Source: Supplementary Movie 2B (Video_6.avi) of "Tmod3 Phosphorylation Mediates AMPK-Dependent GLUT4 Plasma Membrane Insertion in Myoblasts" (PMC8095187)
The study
The authors use cultured L6 rat myoblasts to ask whether tropomodulin 3 (Tmod3), a protein that caps actin filaments, has a role in how the energy sensor AMPK controls the glucose transporter GLUT4, glucose uptake and the actin cytoskeleton.

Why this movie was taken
It belongs to a set comparing Tmod3-knockdown cells that re-express normal Tmod3 (WT) or versions altered at Ser25 (S25A, S25D), each with or without AICAR, a drug that activates AMPK. This one is WT with 2 mM AICAR, added at time zero after 2 h without serum. The cells stably express Lifeact-tdTomato, which labels F-actin (shown in grey). TIRF microscopy shows only about the 200 nm nearest the coverslip. One panel; 121 frames, 15 s apart, over 30 min. Scale bar 10 µm. The white square marks a representative region used for intensity measurement.

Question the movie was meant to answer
Does F-actin near the cell's lower surface change over time after AICAR in a cell carrying normal Tmod3, and if so how and where?

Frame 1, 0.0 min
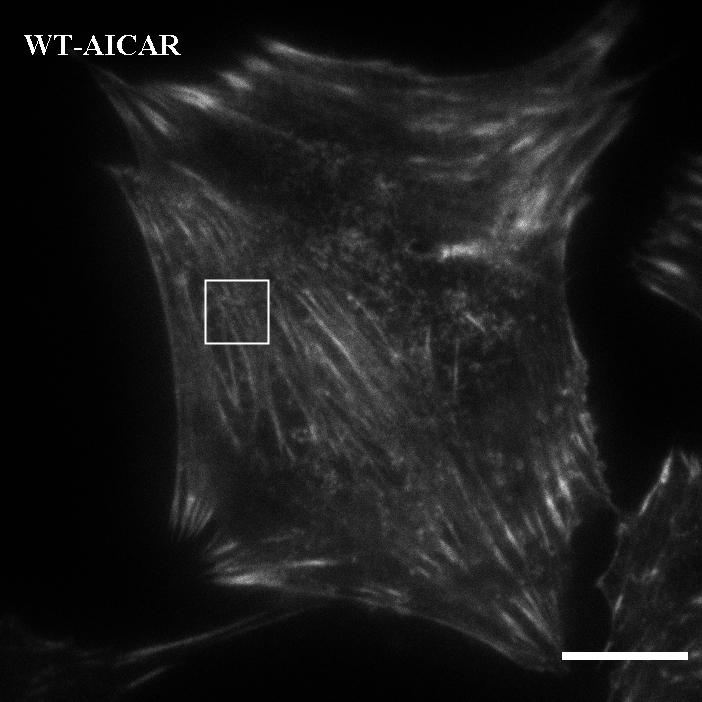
This L6 myoblast rests on an actin skeleton of contractile bundles anchored to the substrate at adhesions, with a thinner cortical mesh under the membrane. Filaments grow mainly at barbed ends and lose subunits at pointed ends. Tmod3 caps pointed ends, most tightly with tropomyosin, so changing its activity could alter filament length and turnover. AICAR enters cells and is converted to ZMP, an AMP mimic that activates AMPK, which in muscle promotes GLUT4 delivery to the surface. The experiment asks whether AMPK remodels basal actin, through which GLUT4 vesicles probably pass, when Tmod3 has an intact Ser25.

At time zero, conversion to ZMP has barely begun, so this is effectively the serum-starved baseline. The cell is well spread and under tension: its edges bow inward between corners where short, thick bundles converge, probably at focal adhesions. Long parallel stress fibres cross the ventral surface, including near the measured square, while the central region holds a mottled, finer mesh and one short dense actin band. Most of the margin is smooth, with little sign of broad lamellipodia; only the lower right flank looks ragged. Because TIRF also brightens whatever lies closer to the glass, later gains could reflect new F-actin or closer contact.

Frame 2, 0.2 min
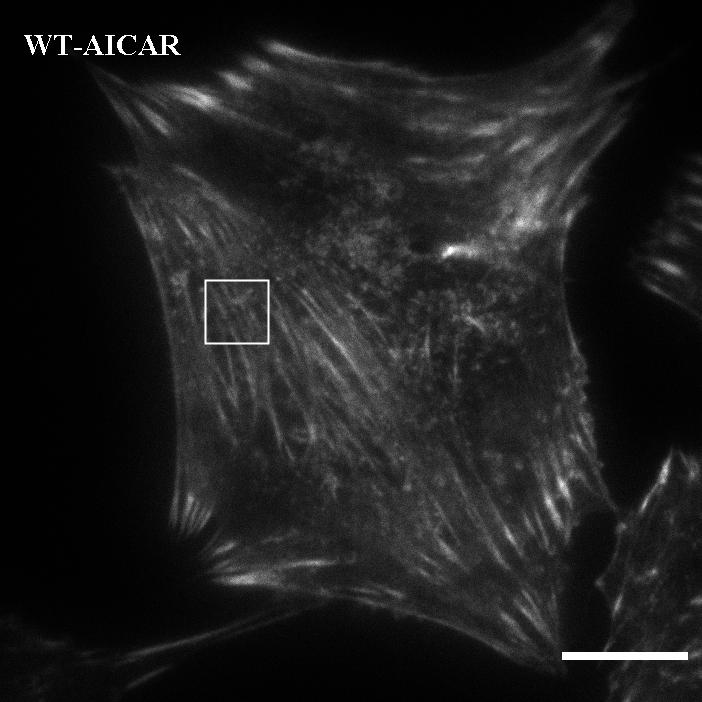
Within 15 s the cell reveals two actin populations that turn over at very different rates. The stress fibres and the bundles at the corners keep their positions and lengths, as expected of filaments crosslinked by myosin and α-actinin and stabilised by tropomyosin. The fine mesh in the cell centre instead rearranges: its specks and short strands form a different pattern, and some patches look slightly denser. Such short cortical filaments typically assemble and disassemble within seconds to tens of seconds, although ruffling of the membrane toward and away from the glass could also contribute. The dense actin band nearby stays in place but becomes more compact and brighter at its inner end, so it is probably being remodelled too.

AICAR must still enter the cell and be phosphorylated to ZMP, so this is most likely basal turnover rather than an AMPK response. It sets the flicker that any later, sustained change must exceed.

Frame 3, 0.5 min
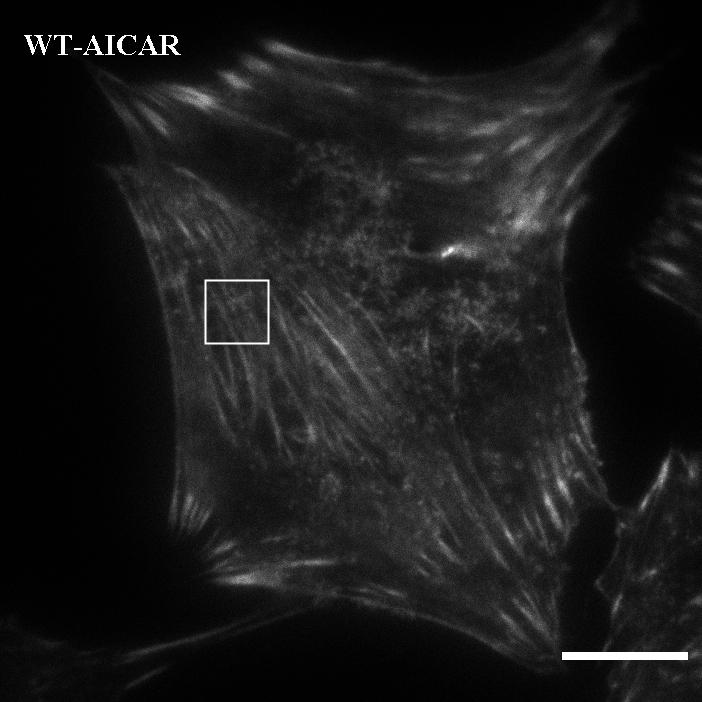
The cell keeps reworking its fine central mesh while the contractile framework holds, so basal turnover continues and no AMPK response is evident. Specks and short strands are again rearranged: below the dense actin band they now form a more continuous net, whereas other patches thin out. Stress fibres, including those in the measured square, keep their courses. They look dimmer than 15 s earlier, but the neighbouring cells dim by a similar 12–15%, so this is a shared dip in signal rather than a loss of F-actin from this cell.

The same dip makes the dense band look narrower; relative to the rest of the field its actin has not fallen. A thin strand, faint before, does gain: it now runs clearly from the band's inner end and curves around a small actin-poor spot toward the mesh. Filaments may be bundling there, perhaps under myosin pull or around a membrane fold or organelle, but F-actin alone cannot tell these apart. At 30 s, little ZMP has probably accumulated.

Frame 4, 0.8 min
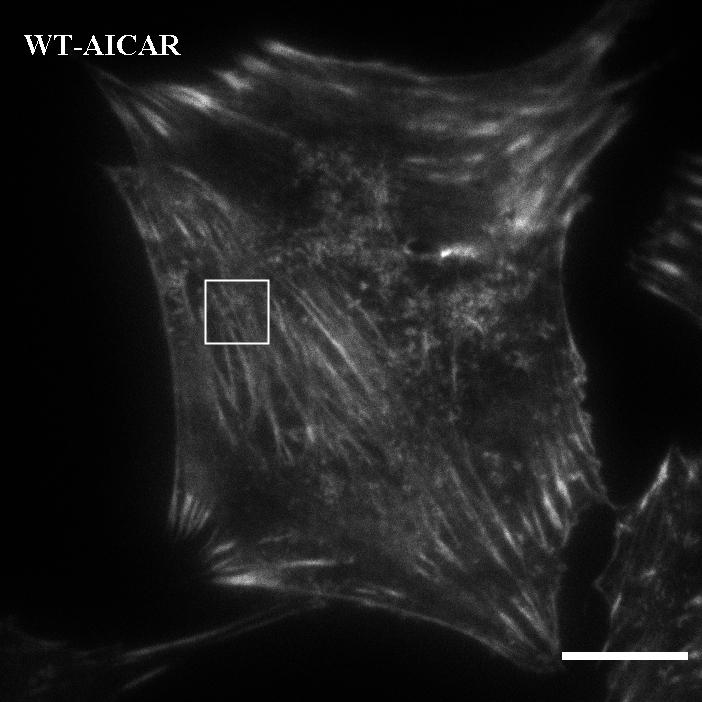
The cell's central cortex is becoming more uneven: F-actin gathers into a dense clump below the dense band, with darker gaps elsewhere, and small clusters now stand out toward the right flank. Local bursts of filament assembly, or myosin pulling short filaments together, could both produce this within 15 s; so could patches of ventral membrane settling closer to the glass. All cells brighten together in this frame, and once that is allowed for the stress fibres and the measured square are essentially unchanged. The clumping is therefore local, not a general gain in basal F-actin.

The dense band gains actin beyond the shared brightening, mostly in its outer part. The strand from its inner end persists, and its far end now curls into a tighter hook around the actin-poor spot, consistent with actin wrapping a membrane fold or vesicle, though no membrane marker tests this.

Stress fibres and corner bundles hold their positions. Mesh rearrangement this early is still most simply basal turnover; an AMPK effect would need to persist or build.

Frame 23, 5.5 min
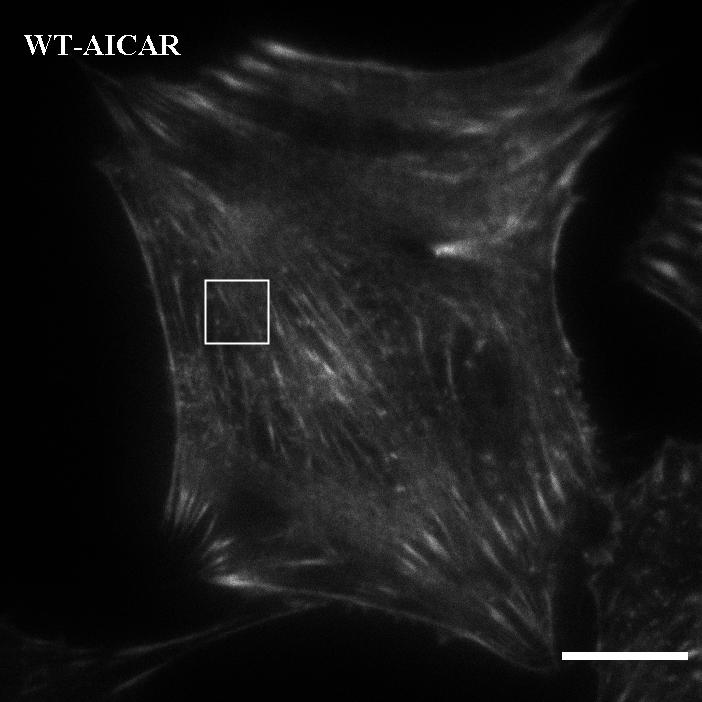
The cell has dismantled the fine F-actin mesh of its central ventral cortex, or lifted it out of the evanescent field. The mesh did not simply fade in place: its patch nearest the upper bundles was strongest at about 1 min and gone by 3 min, while the net below the dense band shifted several micrometres farther from the band between about 1 and 3 min before dispersing. A moving, short-lived patch suggests a ventral actin wave, an Arp2/3-dependent event that arises spontaneously in other cells (PMC3206032). The no-drug cell carrying normal Tmod3 also forms travelling mesh patches, so AMPK need not be involved.

Contractile bundles outlast the mesh but are remodelled. Central stress fibres persist, while fibres in the measured square have dimmed by about a fifth. Thin curved bundles are clearer below the dense band, either newly assembled or unmasked. The band has become a wedge with a diffuse outer tail and has lost its hook, though the dark spot beside it remains.

At the upper right corner, the web of cytoplasm between the two projections has begun to draw back, an early sign of myosin tension winning over adhesion there. The lower right neighbour has settled against this cell's flank, and its bright edge has faded as the narrow gap between them filled. ZMP is probably still building up; basal F-actin shows no gain.

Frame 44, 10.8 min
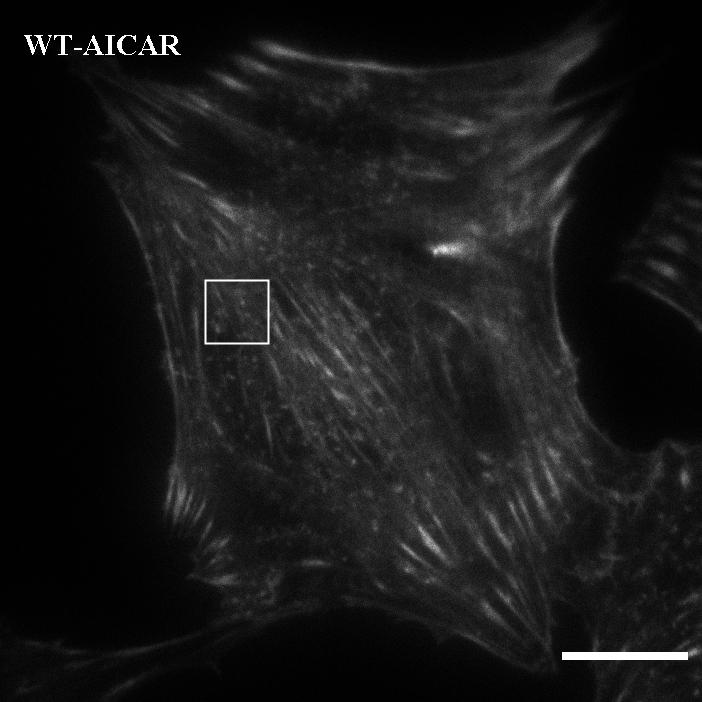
The cell has pushed a ruffling sheet out of its lower right flank and onto its neighbour. Ragged ruffles advanced from the flank at about 6 min, reached the neighbour by about 7.5–8 min, and have since settled into a smooth concave margin that bridges the two cells. A curved, actin-rich seam lies where they overlap, fitting Arp2/3-driven protrusion halted and remodelled at cell contact, although Lifeact cannot assign the seam to one cell. The slit below has narrowed; the wide gap above remains open.

The cell has also opened its lower left edge: the arc of bundled actin running from that corner came apart between about 8 and 9 min, the bright bundle tip shrank, and a fine mesh now extends past the old edge. Local adhesion release with slight spreading, or overlap by the neighbour, would explain it. At the upper right corner the notch between the projections keeps deepening.

Small actin foci have replaced the smoother haze between the upper bundles and below the measured square. They persist as a population while individual spots rearrange, perhaps as endocytic sites or Arp2/3-driven patches; the no-drug cell carries similar foci. Central stress fibres remain, and the measured square is speckled but slightly below its starting signal. AMPK activity is plausible by now, yet these frames show redistribution, not a demonstrated AMPK effect.

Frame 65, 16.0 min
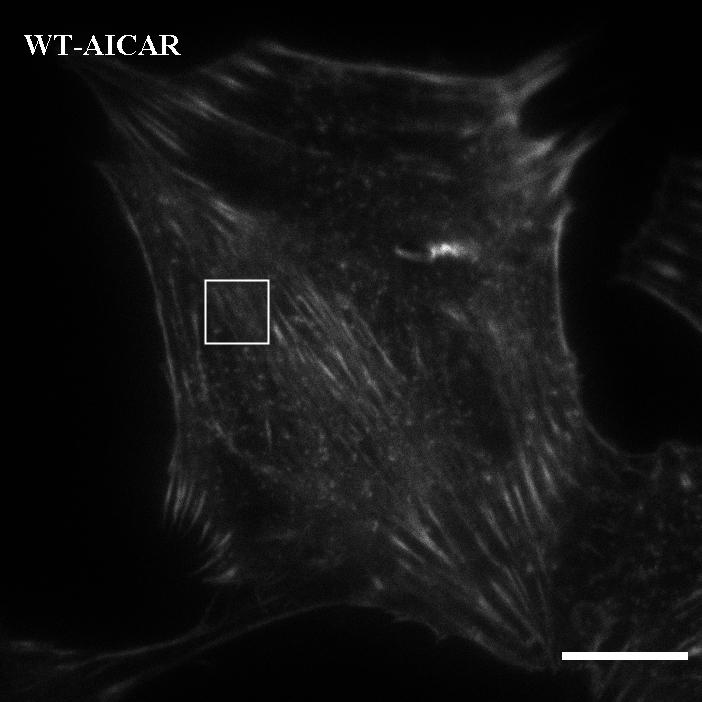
The cell is pulling in parts of its margin while its main contractile framework holds. At the upper right corner the edge between the two bundle-rich projections has retreated faster than before, by a few micrometres since about 11 min, leaving a deep notch, and bundles that fanned inward there have faded or shortened. At the lower left, the mesh that had passed the old edge is gone, leaving fine threads toward the neighbour that resemble retraction fibres. Myosin tension exceeding local adhesion would explain both, though AMPK need not be the trigger.

Central stress fibres remain, now as cleaner parallel strands, and foci still flicker between them. The dense band again carries a curved strand around a dark spot at its inner end, back since about 14 min and stable over the last minute, so it is a recurring structure, perhaps a membrane fold that moves in and out of the TIRF field.

The measured square shows faint fibres and roughly a fifth less signal than at the start. The rest of the cell and its neighbours have dimmed by a similar or greater amount, so bleaching or another shared loss is likely. At 16 min, the visible response remains local remodelling, without a basal F-actin gain.

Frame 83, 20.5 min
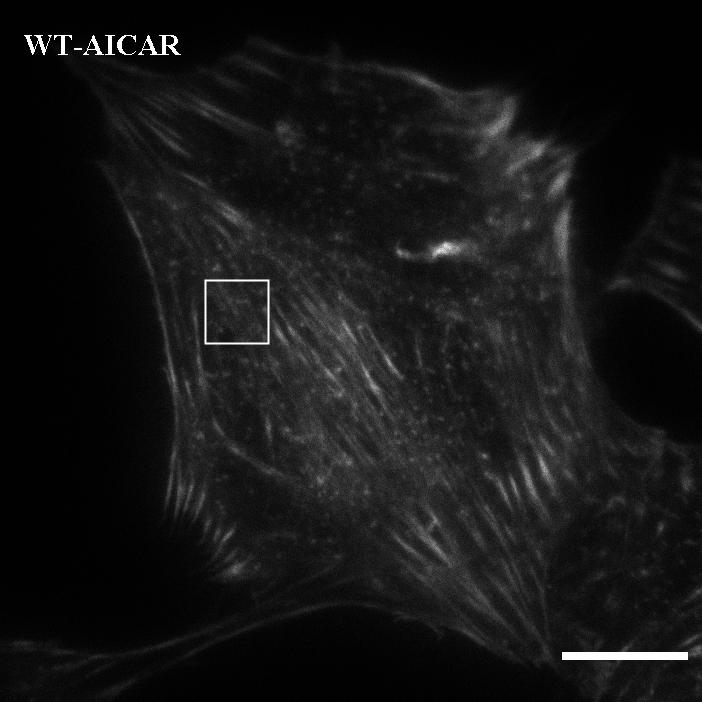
The cell has now withdrawn its upper right corner. Both pointed projections have lost their tips, leaving a blunt, stepped margin backed by short, thick bundles, and the upper edge slopes down to meet it. Retreat has slowed to almost nothing, so the cell has probably settled on adhesions further in after myosin tension detached or slid the outer ones; lifting of the tips out of the TIRF field could exaggerate the loss.

The flank below does the opposite. From about 18.5 min it has pushed a thin sheet into the gap, advancing roughly 2 µm over much of its length, starting at the lower end beside the neighbour and moving up. The actin band along the old edge above it has thickened. Since about 20 min the upper right neighbour has also begun to reach across the gap, with F-actin gathering at its nearest corner, so both cells are closing on each other. The cell is shifting its contacts rather than simply contracting.

Inside, central stress fibres persist and a curved bundle below the measured square has become more continuous. The dense band keeps its strand, supporting a durable structure. The square shows fine specks but no F-actin gain, so attributing this edge remodelling to AMPK would need matched no-drug cells.

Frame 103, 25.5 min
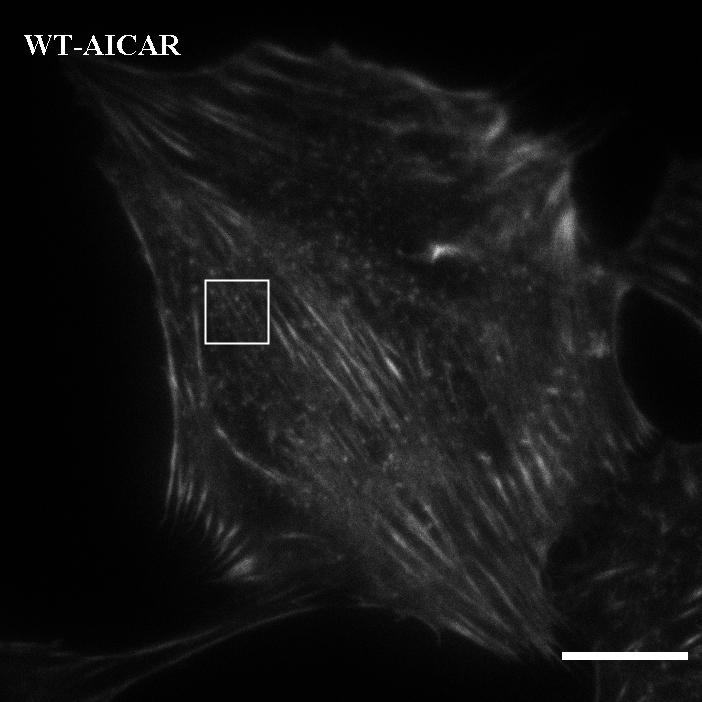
The cell and its upper right neighbour have joined across the gap beside the right flank. The neighbour's reaching corner became densely actin-rich from about 21 min and touched the flank by about 22 min; a bridge has linked the cells since. Below it, this cell's sheet has advanced about 2 µm more. Arp2/3-driven assembly probably pushed both fronts, though overlap hides which cell owns the bridge. The sheet carries faint parallel fibres, and its margin is already concave with a comb of short bundles at its lower end, so it is probably adhering and coming under tension.

A dense actin patch flared in the bridge at about 24.5 min and broke up within a minute, and a new clump then appeared about 4 µm farther down the flank. Such jumping, short-lived patches fit bursts of cortical assembly rather than stable adhesions.

Behind the new margin, the cell has dismantled the lower part of the former edge band, leaving a faint line; the upper part has become a short, thick wedge, probably anchored to a stronger adhesion. Upper-corner bundles and central stress fibres persist. The dense band has shortened and its inner strand has faded, while the square shows faint fibres and specks without a gain. Spreading therefore proceeds without a rise in basal F-actin; contact with the neighbour could drive it as readily as AMPK.

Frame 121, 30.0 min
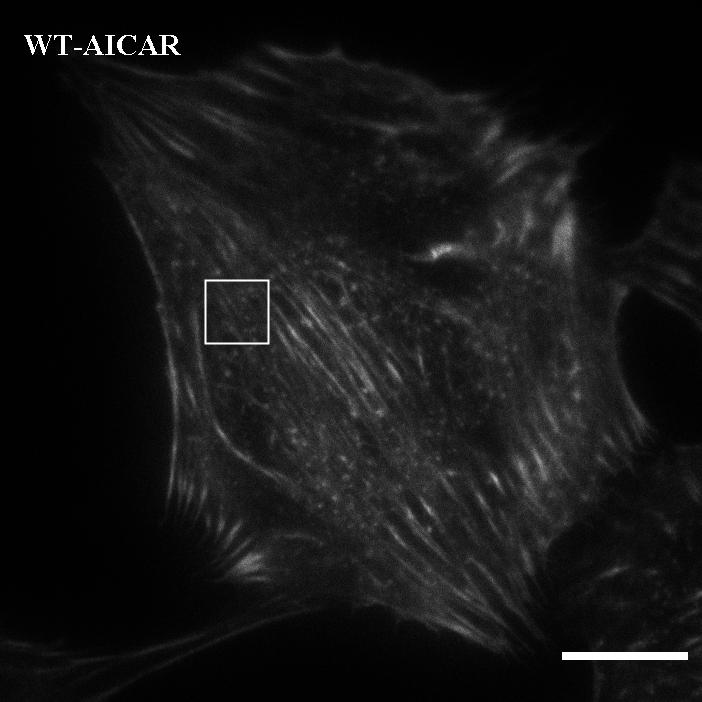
The cell consolidates its newly spread right flank. Its margin no longer advances, the dense actin clump near the contact with the neighbour lingered at the edge for a few minutes and has gone, and the comb of short bundles at the flank's lower end persists. This fits a young protrusion held under tension, with filaments bundled at adhesions, though no adhesion marker tests it. The wedge at the former edge also remains.

Inside, the curved bundle below the measured square now runs as a longer, continuous arc up alongside it, probably by bundling or by settling into the TIRF field. An actin-poor zone between the central stress fibres and the right-hand bundles, partly filled at 25.5 min, has reopened; local disassembly or membrane lifting could explain it. Foci still flicker, and the dense band changes shape within seconds, so its shortening at 25.5 min was probably fluctuation.

The square ends about a quarter dimmer than it began, in step with the whole cell and matched or exceeded by the neighbours, so no F-actin gain stands out even against this shared decline. After 30 min of AICAR, this cell visibly redistributes basal actin; detecting a modest AMPK effect needs bleaching-corrected measurements across many cells.

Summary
This myoblast balances myosin tension on adhesion-anchored bundles against rapid turnover of finer cortical actin. Tmod3 should tune that turnover by capping pointed ends, but Tmod3 is not imaged here. From 0 to 0.8 min, the cell reshuffled its central mesh within 15 s while its stress fibres held. The mesh then clumped, shifted several micrometres and dispersed by about 4–5 min, like a ventral actin wave. By 10.8 min scattered, flickering foci occupied the ventral cortex. Meanwhile the lower right flank ruffled out at about 6 min and settled against its neighbour by 8–9 min. The notch at the upper right corner deepened slowly from the first minutes, fastest between about 11 and 16 min, and by 20.5 min both pointed projections had lost their tips. From about 18.5 min the right flank advanced into the remaining gap, ending some 3–4 µm beyond its starting position, while the upper right neighbour reached across from about 20 min and met it by about 22 min. A dense wedge formed at the former edge from about 21 min and persisted. Central stress fibres remained throughout, and a long curved bundle became continuous by 30 min. The cell therefore rearranged its basal actin without an overall gain.

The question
The movie answers this partly. Basal F-actin changed in arrangement: mesh gave way to foci (0.5 versus 10.8 min), the upper right corner withdrew (0 to 20.5 min), and the right flank spread (6–9 min, then 18.5–25.5 min). Increases were local, at the right-edge wedge and the curved bundle. The measured square fell by about a quarter, in step with the whole cell, and the neighbours fell as much or more, so bleaching or another shared loss is likely and could mask a modest gain. The companion movies do not settle it. The no-drug cell pair with normal Tmod3 kept its overall signal and its square changed little, yet it too showed travelling mesh patches, foci and a new protrusion. With AICAR, the square rose by about a fifth in the scrambled-control cell, was nearly flat in the S25A cell and fell in the S25D cell. With one movie per condition, none of these remodelling events can be assigned to AMPK or Ser25.

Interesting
1. The cell withdrew one corner while spreading at its flank, and the two overlapped: slow corner retreat and the first flank ruffles both preceded the fast corner withdrawal, and the main flank advance came after it. Freed actin or released tension may have helped the later advance, or contact with two neighbours may have triggered it; the causal link is a guess. Laser-cutting corner bundles in isolated cells, with paxillin labelled, would test it.

2. A dense actin band stayed near one place for 30 min while its strand or hook came and went. It could be a membrane fold, an invagination or actin around an organelle. Its persistence is certain, its identity unknown. A membrane dye, GLUT4 or caveolin imaging, and correlative electron microscopy would help.

3. Mesh patches moved and vanished, and discrete foci took their place. Ventral F-actin waves arise spontaneously in other cells, with Arp3 in them and integrin engagement behind them (PMC3206032), so these patches may be such waves, meeting GLUT4 traffic only incidentally. I am moderately sure of the pattern, but membrane height could contribute. Imaging Arp2/3, clathrin and a volume-membrane reference, with and without AICAR or CK-666, would test it.

